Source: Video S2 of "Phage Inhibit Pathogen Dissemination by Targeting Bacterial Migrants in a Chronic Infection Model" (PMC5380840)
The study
The authors grow the bacterium Pseudomonas aeruginosa without shaking in SCFM2, a synthetic medium that mimics cystic fibrosis sputum, where it forms small dense aggregates. They use 3D confocal imaging to follow the community and test what bacteriophage do to it.

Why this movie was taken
It is the phage-treated condition; a separate movie shows growth without phage. Wild-type strain PAO1 carrying an mCherry plasmid grew for 4 h, then a cocktail of two lytic phage was added (about two phage per bacterium) and imaging began. The frames show computed surfaces (Imaris) in a 3D box, not raw fluorescence. Colour is a size class, not a second marker: red = objects above 5 µm³, called aggregates; green = objects of 0.5 to 5 µm³ (about one to five cells), called dispersed cells. Stacks were taken every 30 min; the text says for 15 h, but the printed clock runs from 0 to about 19.5 h over 40 frames. The imaged volume is stated elsewhere as about 135 × 135 × 60 µm. Scale bar 20 µm.

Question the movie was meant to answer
After phage addition, how do the amounts, sizes and positions of aggregated and dispersed bacteria change over time, if at all?

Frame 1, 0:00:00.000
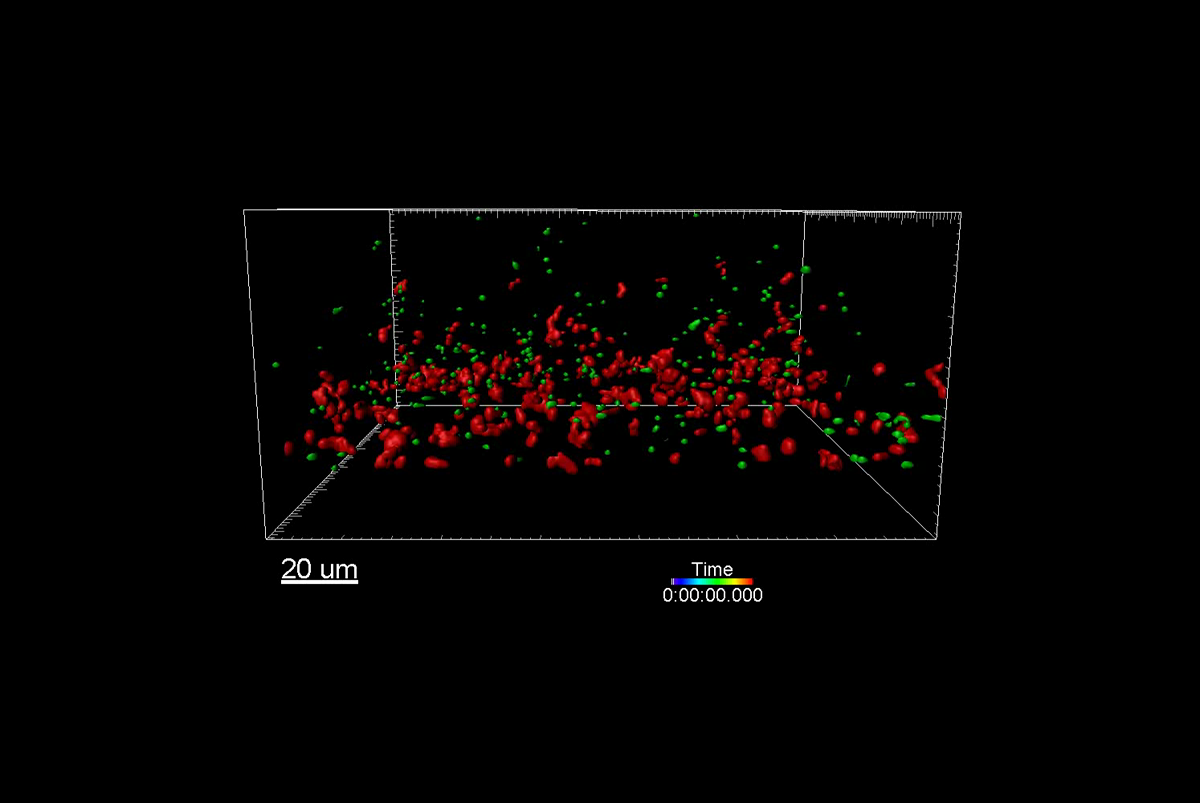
The system is a young *P. aeruginosa* community living as small, dense clumps suspended in a sputum-like medium. The mucin and DNA polymers in SCFM2 can crowd or bridge cells together, and daughters that stay put after division enlarge a clump, while other cells remain free to swim or drift and could found new ones. mCherry is made inside the bacteria, so a surface reports cells that still hold the protein; lysis should release it and erase the surface, although an infected cell can stay fluorescent until it bursts.

The experiment asks whether two lytic phage can break this community. At about two phage per bacterium, most cells could be infected in one round if adsorption were efficient and even, but polymers and tight packing may slow phage reaching cells inside clumps.

After 4 h of growth, the community is already well aggregated: many compact or lobed aggregates, some near 10 µm across, crowd a layer in the lower part of the volume. Dispersed cells lie among them and make up much of the sparse population above. Both lifestyles therefore coexist before any phage effect is evident. One frame cannot show whether dispersed cells are joining or leaving aggregates, nor who is infected.

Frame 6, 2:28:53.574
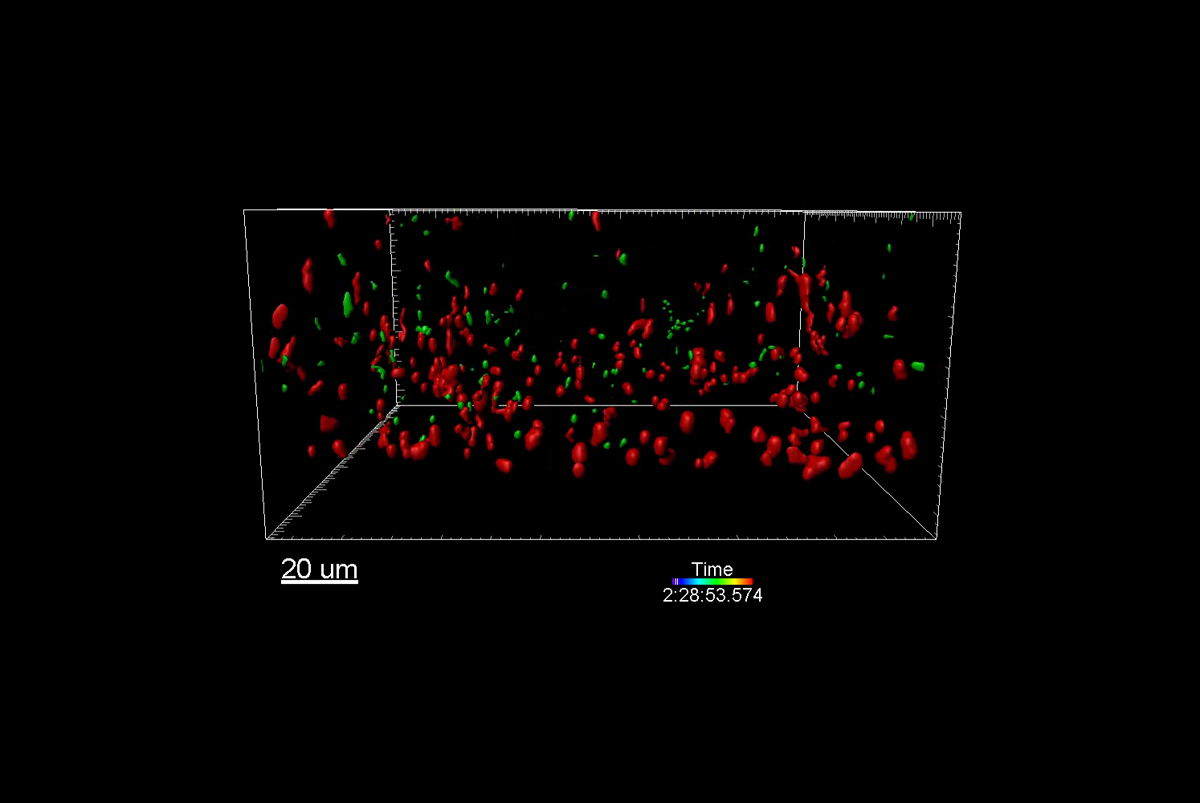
The community survives its first two and a half hours with phage, and its aggregates are not cleared. Visible dispersed cells fall by about half within the first half hour and stay low to 2 h, while the crowded lower layer thins by about a third by 1.5 h into separate, mostly compact aggregates. The untreated culture, filmed on the same clock, loses a similar share of both, so phage lysis is not needed to explain either loss. Swimming or drifting out of view, joining aggregates or growing past the size cutoff could act in both cultures.

Between about 2 and 2.5 h the population spreads abruptly upward: aggregates and dispersed cells now occupy the formerly sparse upper medium, and dispersed cells are back to about half their starting number. The lowest aggregates stay at the same height, so this is no focus shift. Whole aggregates appearing above within 30 min suggests drift or flow of the medium rather than division alone. Their vertical stretching may partly be axial blur or motion during the stack. A cluster of tiny dispersed objects also appears, possibly a loosening or partly lysed aggregate. Surviving aggregates could be shielded, slowly infected or resistant; these surfaces cannot distinguish them.

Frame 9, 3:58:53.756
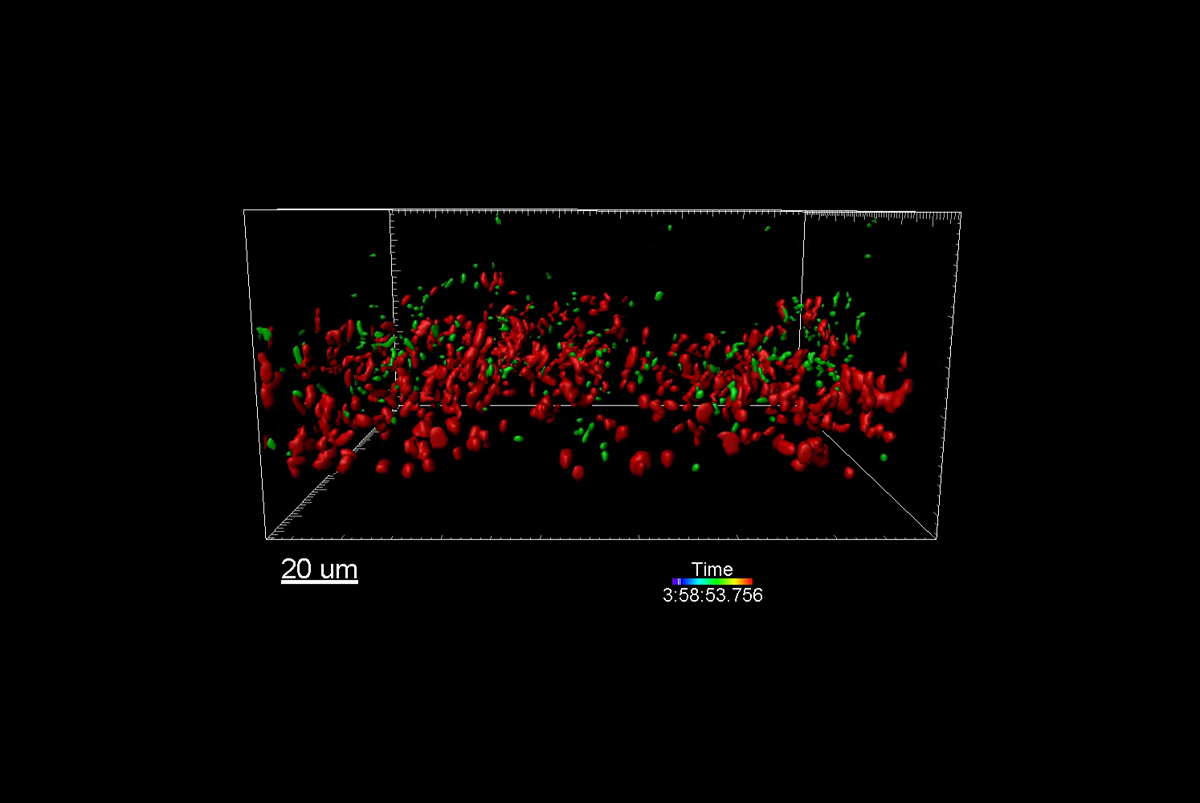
The community is now growing or gathering faster than phage remove it. Over 90 min, aggregates become clearly more numerous and pack into a nearly continuous band in the lower-middle volume, with the largest gain in the last half hour. Dispersed cells rise sharply by 3 h and then hold level among the aggregates. The aggregates' projected area grows about one and a half times, which fits division by uninfected, shielded or resistant bacteria, but cells carried in from outside the volume could contribute. The untreated culture, filmed on the same clock, gains dispersed cells but little aggregate biomass in these 90 min, so phage are not visibly holding this community back.

The upper medium meanwhile empties, gradually at first and almost completely by 4 h, leaving a few dispersed cells. The earlier upward spread was therefore temporary, which favours drift or flow over lasting colonisation; settling probably explains the clearing better than lysis, since the band below fills as the top empties.

Many of the added aggregates are small and elongated, unlike the rounded ones persisting at the base. They could be young clusters of daughters or fragments of older aggregates, though axial blur may exaggerate their length. Dispersed cells beside them could be founders or shed cells.

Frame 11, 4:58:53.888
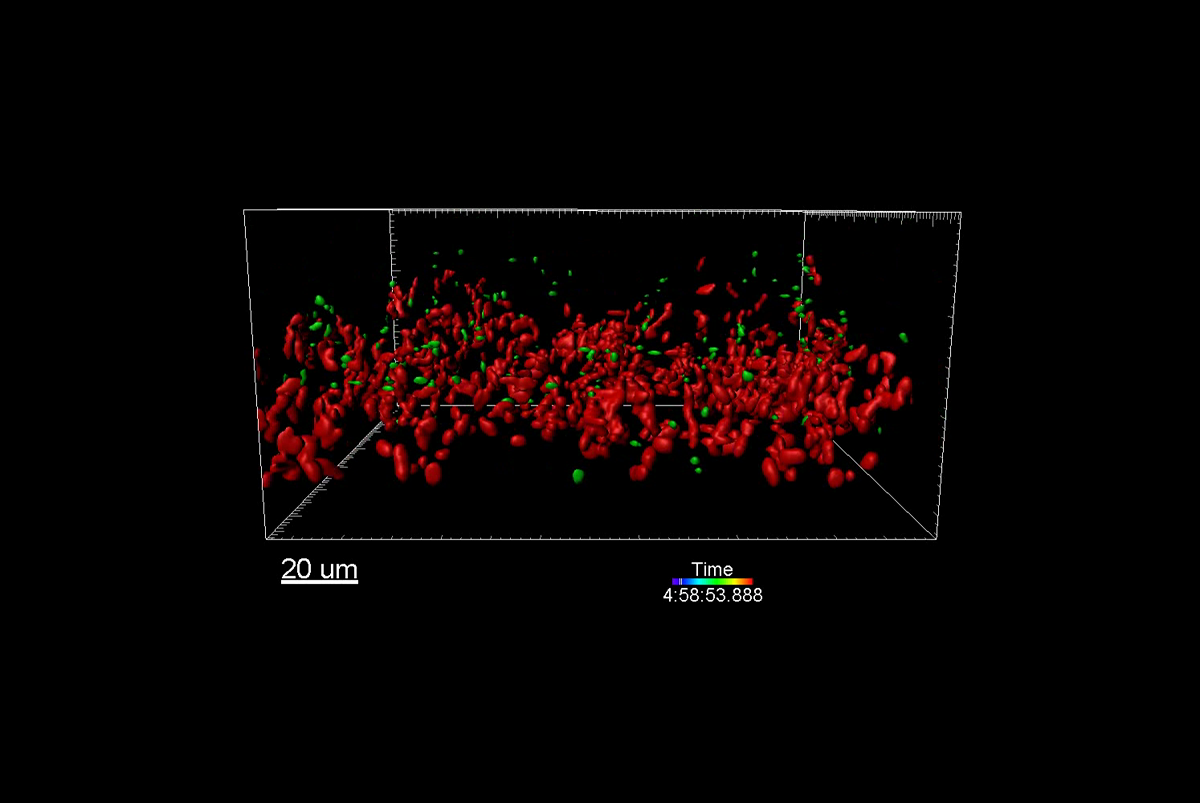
The community keeps gaining biomass, and that biomass is shifting into aggregates. Over the hour, aggregates become more numerous and often larger, fill the gap near the middle of the band and crowd into branching, lobed masses, already evident at about 4.5 h. Visible dispersed cells thin out gradually, by about a quarter, so their earlier recovery has stopped, although crowding also hides some of them.

A likely link is division without separation: a cluster of three or four cells needs only about one doubling to pass the 5 µm³ cutoff and count as an aggregate. Cells joining aggregates, or surfaces merging as neighbours crowd, would have the same effect. Phage could also be lysing exposed free cells preferentially, but any such killing is outweighed by growth or by arrival from outside the volume.

A few small aggregates and dispersed cells reappear above the band by 5 h. Most aggregates within the band change too much to trace, probably through growth and movement of the medium, while a small clump at the base keeps its place and probably rests on the dish floor.

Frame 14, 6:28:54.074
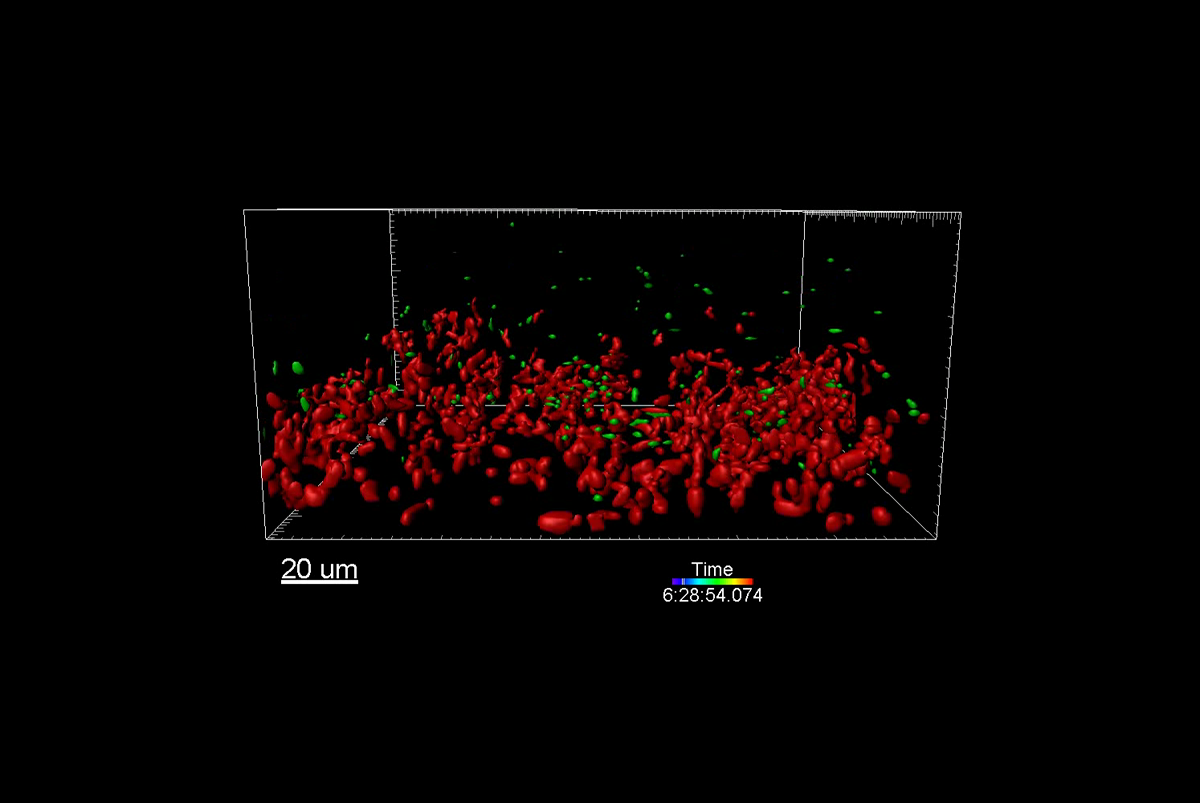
The community keeps its aggregates and then appears lower in the volume as a body. Until about 6 h the band stays in place and packs tighter, with neighbouring aggregates thickening into broad joined masses, as continued division without separation would produce. In the last half hour the aggregates shift down together by roughly 10 µm, so that large ones now lie near the base of the imaged volume. A tall columnar aggregate appears to keep its shape as it drops, so some aggregates are traceable here. A drop shared by the whole field suggests a change of focus rather than settling. The untreated culture, filmed on the same clock, was displaced down by a similar amount half an hour earlier, which makes an instrumental cause likely.

As the band drops, gaps open in it and dispersed cells become evident in a central patch. Their total hardly changes, so this is mostly a local change or a clearer view. The patch could hold shed daughters, free cells multiplying, or remnants of partly lysed aggregates. Phage may be contributing to the loosening, but the aggregates are not collapsing, and net growth over the last half hour is unclear.

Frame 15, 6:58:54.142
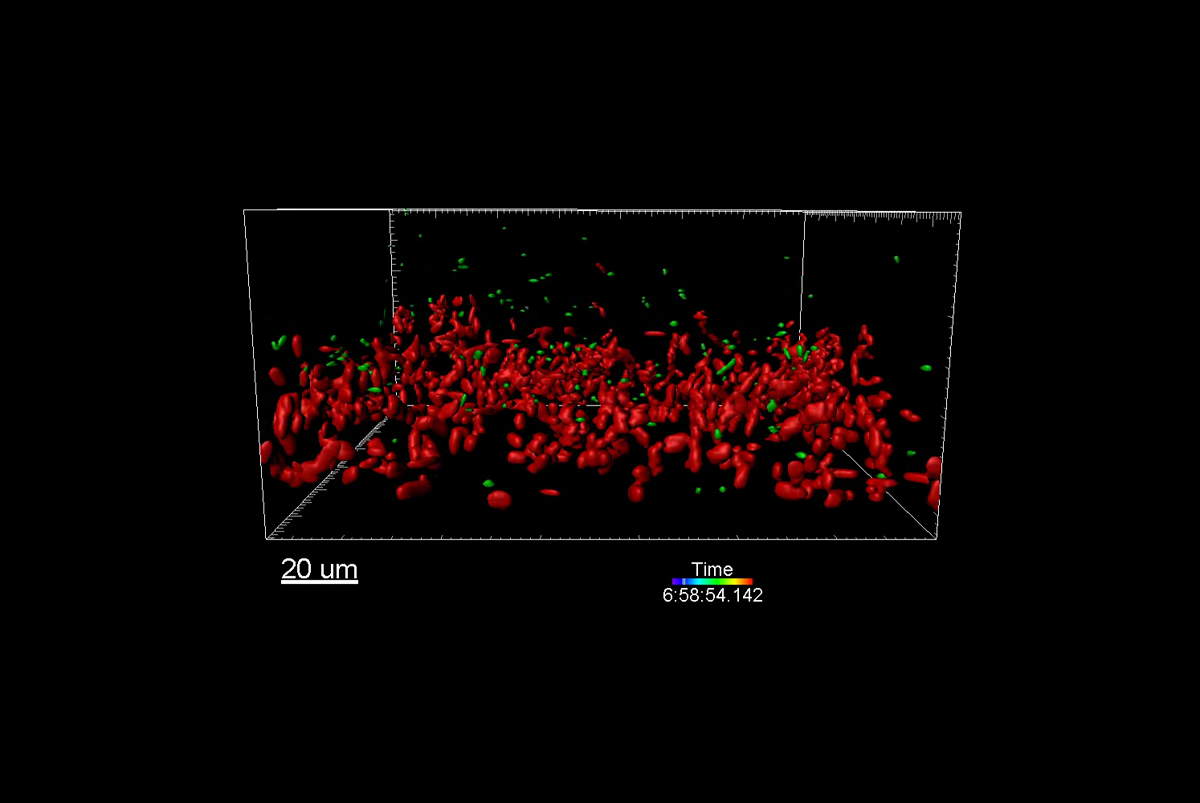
The community moves back up by roughly 5 µm, about half of the earlier drop, while its aggregates hold together. The tall columnar aggregate moves up with its neighbours and keeps its general form, and the strip beneath the band widens. This partial reversal makes lasting settling an unlikely explanation for the earlier drop. A focus change fits both shifts best, so the emptier base is not evidence of lysis.

Within the band, the central patch that held many dispersed cells is now packed with small aggregates, and fewer dispersed cells remain in it. Half an hour allows perhaps one division, enough to carry clusters of three or four cells past the size cutoff, although joining or merging surfaces could do the same. That favours multiplying young clusters over remnants of lysed aggregates in this patch. Scattered dispersed cells persist above, so phage have eliminated neither population.

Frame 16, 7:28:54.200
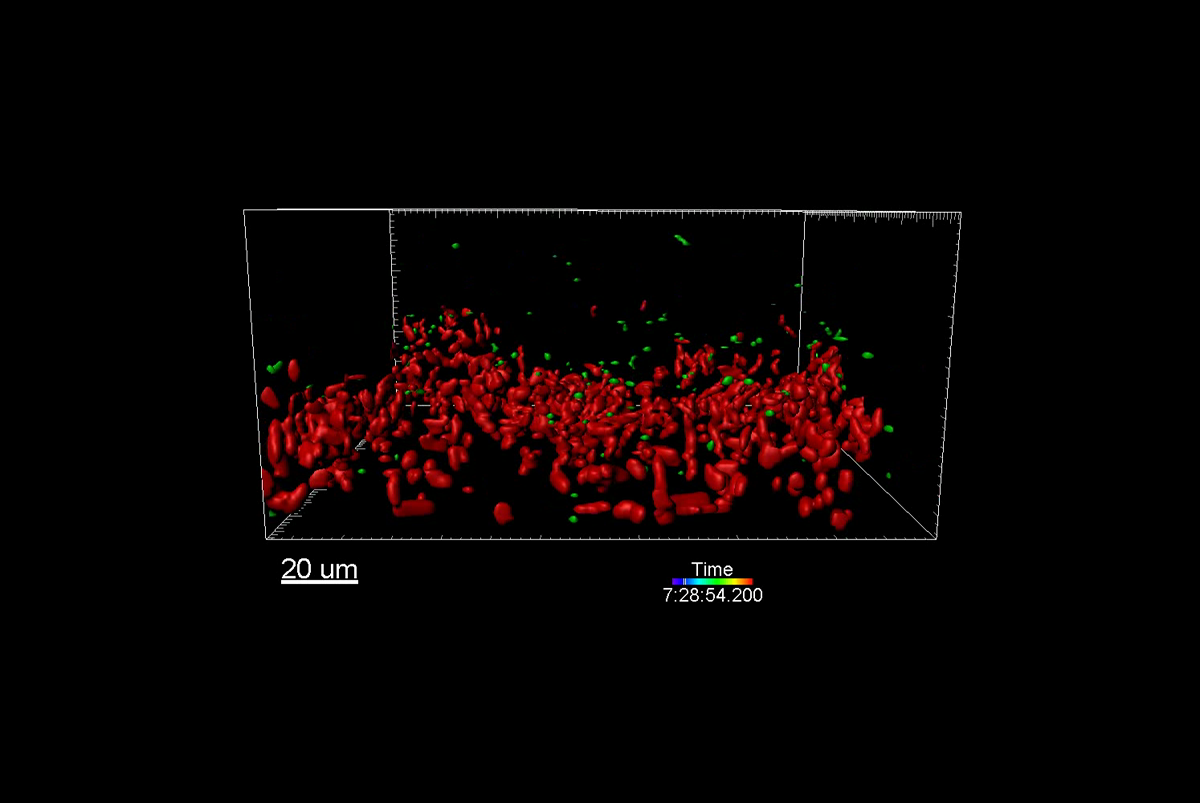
The community appears lower again, by roughly 5 µm, and its aggregates stay intact while the band packs tighter. Large aggregates return to the base of the imaged volume and the upper edge of the band drops with them. After a drop and a rise, this second whole-field shift strengthens the case for changing focus over steady settling. Some broad, flat-sided aggregates near the base are probably shaped partly by motion or surface reconstruction.

Within the band, small and elongated aggregates crowd together, especially centrally and toward the right, with fewer dispersed cells between them. Continued division without separation fits this, though merging surfaces could contribute. Dispersed cells now lie mostly along the band's upper margin, while the medium well above it holds fewer. Phage could be removing exposed free cells, but joining aggregates or leaving the volume would look the same. More than seven hours after phage addition, there is no sign of aggregate collapse.

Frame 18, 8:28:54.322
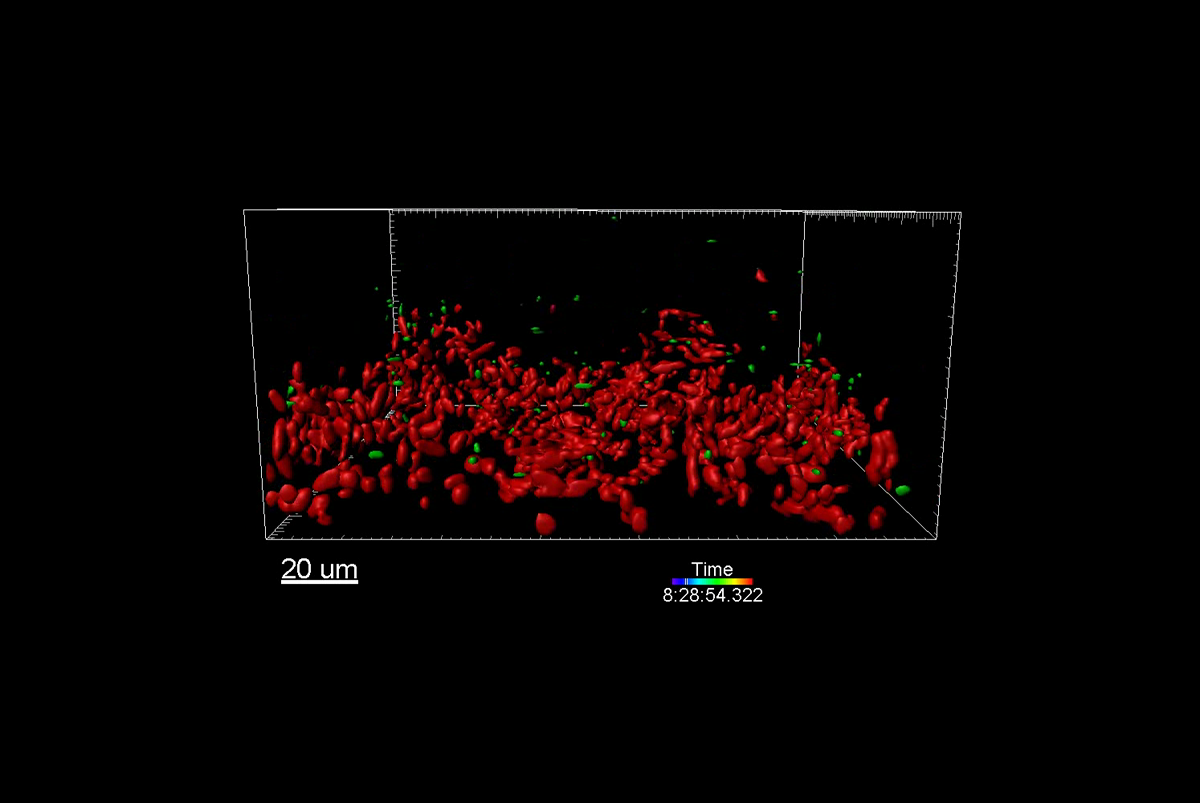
The community rearranges internally while keeping its aggregates, with little evidence of net loss. In the last half hour, aggregates in the centre pack into a broad, flattened mass low in the band, bordered by a curved chain of small ones. Just to the right, thin, curved aggregates arch above the band. Columns beside this region stay upright and the flanks change less, so a uniform focus shift cannot explain the pattern. Local flow or stretching of the polymer network probably reoriented the aggregates, although motion during the stack could also smear their surfaces sideways. Continued growth may add to the crowding, but it is hard to separate from compression and merging surfaces.

Dispersed cells briefly become more numerous in the upper medium near 8 h, then fall back within 30 min. Such brief swings fit cells moving through the volume at least as well as release followed by phage killing, so they do not show a lasting dispersal response.

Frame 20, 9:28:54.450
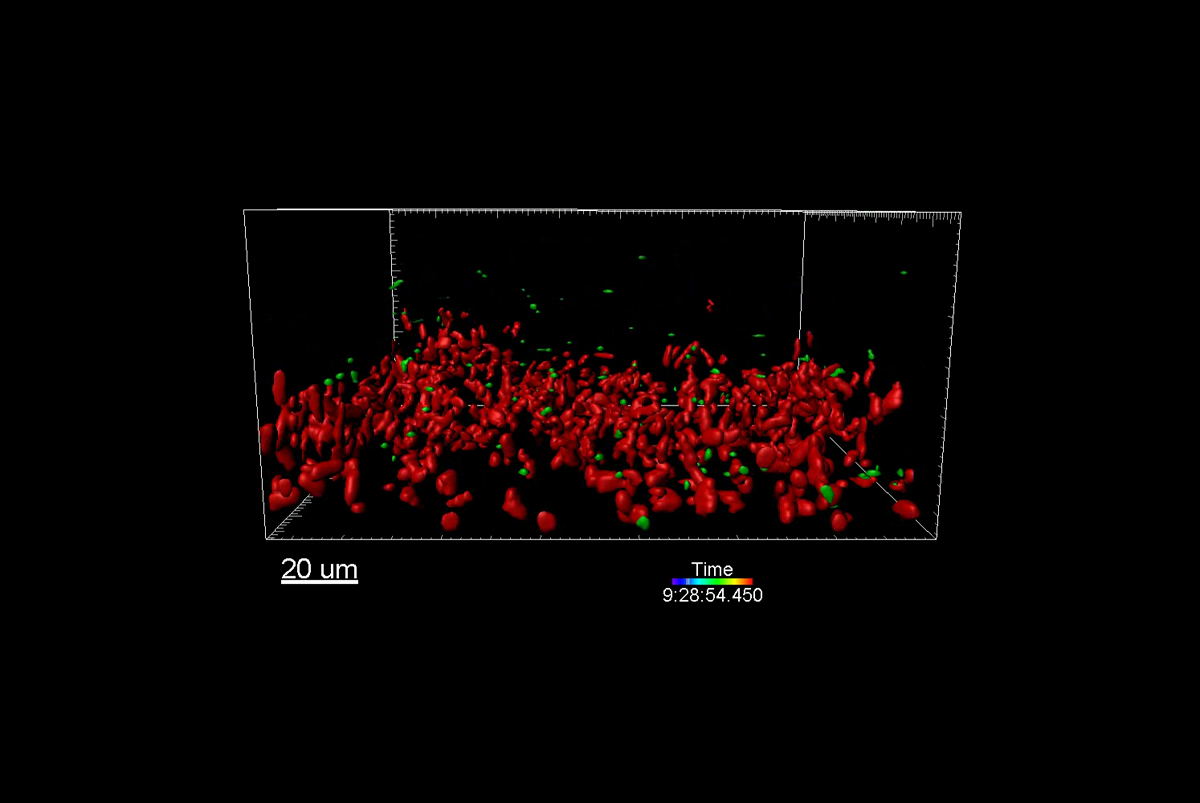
The community is being stirred while keeping its aggregates, with no clear net growth or loss over the hour. The broad, flattened central mass opens into separate aggregates within the first half hour, so it was a transient crowding rather than a lasting product of growth. Its biomass is not obviously lost, since small and elongated aggregates still pack the band.

At about 9 h, a stack of thin, flat aggregates and dispersed cells rises above the band left of centre, then is gone by 9.5 h. Such layering suggests a clump moving sideways while successive optical slices were taken. A rounded aggregate at the base stays in place throughout, probably resting on the floor, so this motion reflects local movement of the medium more than focus drift.

Dispersed cells are somewhat more evident among the lower aggregates by the end. They could be shed daughters or fragments of lysing aggregates, but phage are not visibly clearing either population.

